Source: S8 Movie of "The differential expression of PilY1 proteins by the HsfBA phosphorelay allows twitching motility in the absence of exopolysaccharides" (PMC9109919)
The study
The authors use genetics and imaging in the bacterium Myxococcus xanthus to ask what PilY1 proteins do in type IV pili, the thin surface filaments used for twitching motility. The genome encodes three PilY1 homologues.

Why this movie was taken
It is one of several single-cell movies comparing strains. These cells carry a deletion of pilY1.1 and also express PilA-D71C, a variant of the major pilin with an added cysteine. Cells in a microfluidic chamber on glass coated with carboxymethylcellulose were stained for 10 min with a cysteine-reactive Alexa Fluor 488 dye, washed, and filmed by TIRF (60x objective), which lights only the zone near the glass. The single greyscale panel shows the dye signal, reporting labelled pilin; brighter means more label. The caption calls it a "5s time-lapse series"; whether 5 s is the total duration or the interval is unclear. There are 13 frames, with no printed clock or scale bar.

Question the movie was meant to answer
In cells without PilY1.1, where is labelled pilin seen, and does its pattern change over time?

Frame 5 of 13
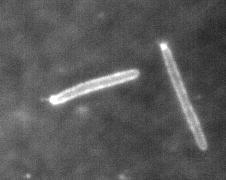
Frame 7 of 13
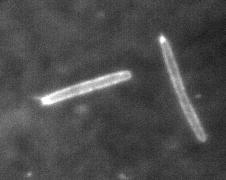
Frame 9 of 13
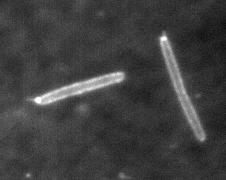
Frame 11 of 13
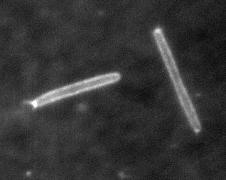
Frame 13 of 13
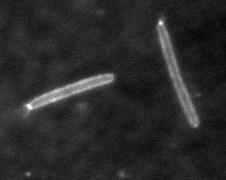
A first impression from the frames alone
The front swings toward an oblique labelled stub and partly back when the stub collapses. Seen: the front lies to one side in frame 11, shifts markedly to the other in frame 12 when a bright oblique stub points that way, and partly returns in frame 13 when only a compact spot remains. Nearby surface specks hardly move, so this is not stage drift. Inference: an anchored pilus under tension may bend and steer the cell, then let go or finish retracting, which would mean load-bearing pili without PilY1.1. Alternatively, body flexing carried a passive stub round.

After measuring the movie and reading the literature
Bacterium's front swings toward its labelled pilus stub
Once, in one of two cells, the front of a crawling bacterium bent by about 7 degrees just as a bright stub of labelled pili appeared on that side, then partly straightened; a pulling pilus could do this, but the same cell also bent without a stub and the cause was not tested.

Type IV pili pull Myxococcus forward from its leading pole. The question is whether one stub of labelled pili, in a cell lacking the tip-associated protein PilY1.1, was seen pulling the front sideways. What could not be tested comes first: the order of stub and bend within one frame step, the force, and the effect of removing PilT or gliding in this strain. The one general test available came out against a rule. Across 60 frame steps in five cells, turning did not follow the side of the polar signal, and of six turns of 3 degrees or more only this event clearly agreed. That measure is crude and misreads at least one filament visible in the wild type.

The event itself is real: one event, in one of two cells. Between frames 11 and 12 the front third of the dimmer cell turned 7 to 9.5 degrees to its right, the largest of the 60 steps. A bright polar feature appeared at the same time, pointing 62 degrees to the same side. In frame 13 the stub had shrunk to a near-compact spot and the front returned by 1.4 to 3.5 degrees. Excluding the pole or changing the threshold does not remove the swing, and surface specks drift by under a pixel in the late frames. The tail advanced about 5 pixels during the swing and not at all during the return.

A short attached pilus pulling obliquely and then retracting or letting go would explain this. But the same cell was bent by as much in frames 7-8 with only an axial spot, and swung the other way from frame 10 to 11 with no stub on that side. In frame 4 a feature pointing 61 degrees left came with almost no turn. Bending without stubs meets part of the first reader's own refutation test, though it does not exclude pulling here.

Wild-type cells advance, turn and carry oblique filaments. Two touching cells without the retraction motor PilT do not visibly move, but their fits are too noisy to quantify swings. No gliding mutation is listed for the strain, so gliding and passive flexing remain possible.

The source paper already says these pili extend and retract as in wild type. Its Fig 6C strip shows one filament followed by a lean, and one without. Bending is not discussed. Labelled leading-pole pili are known to propel wild-type cells, and a different PilY1 cluster suffices for motility.

The swing is confirmed; steering by a loaded pilus is plausible but untested. Faster imaging with pilT and gliding mutants would settle it.

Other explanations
1) Body flexing or gliding moved the front, and a passive or newly extended pilus merely lay that way (about 43%). For: frames 7-8 bend and the frame 10-11 swing occur with no matching stub; no gliding mutation is listed for EM918 (delta-pilY1.1 PpilA-pilA-D71C), so gliding may be active. Against: coincidence with the largest of 60 swings; delta-pilT cells, also with no gliding mutation listed, stay still, though that is two touching cells in one movie.
2) The stub is a polar cluster or pilus bundle seen obliquely as the tip tilts in the thin TIRF zone (about 10%). For: the polar spot is bright and changes shape throughout. Against: a 62 deg elongation with signal extending beyond the pole.
3) Stage drift, splice or fitting artefact (about 2%). Against: specks move smoothly and slightly; fits excluding the pole agree.
4) Slingshot, an abrupt turn when an opposing pilus releases (known in Pseudomonas): cannot be separated from direct pulling at this frame rate; counted within the leading explanation.

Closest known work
Nearest: PMC7668184 (opened, passages): same PilA-D71C label, CMC and TIRF in wild type; leading-pole filaments propel cells as they extend and retract. What is left as new: one front swing and partial return timed with one oblique stub, in a delta-pilY1.1 cell.
PMC9109919 (source, opened): extension and retraction in this strain; front swing not described.
PMC7541494 (opened, passages): minor pilin/PilY1 cluster_1 or cluster_3 alone suffices for T4P-dependent motility, so load-bearing pili without PilY1.1 are expected. Differs: colony assays, whole-cluster deletions.
PMC5385500 (opened, passages): Pseudomonas model and data; release of one of two tensed pili reorients a rigid rod toward the remaining pilus. Differs: species, rigid body, no labelled pili.
PMC4263163 (opened, passages): Pseudomonas pilus-mediated pulling and slingshot. Differs: species, no pilus imaging in the passages read.
PMC13584747 (opened, passages): M. xanthus single-cell T4P movement impaired without PilT or PilU. Differs: tracking in A- strains, no bending found.
PMC4731782 (opened, few passages): pilus-driven single-cell motility patterns; nothing on bending found by the search.
PMC5349195 (abstract opening only): gliding rods bend occasionally, supporting the rival.
PMC3150923 (slingshot original): could not be opened.

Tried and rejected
Stage drift (specks). Stub contaminating the body fit (front 9 px excluded and an independent centreline give the same sign). Threshold choice (0.3 and 0.5 agree). A general rule that the front turns toward the polar signal: not found in five cells, with a crude measure. A fan-angle stub detector gave a weak score (0.00) at the visible frame 12 stub and was discarded. The two touching delta-pilT cells were merged by the mask; their centreline fits had SD 1.8-2.5 deg, with length jumps of 51-77 px and a spurious -7.2 deg step in the lower cell, so only their visible lack of translation is used. PMC3150923 could not be opened.

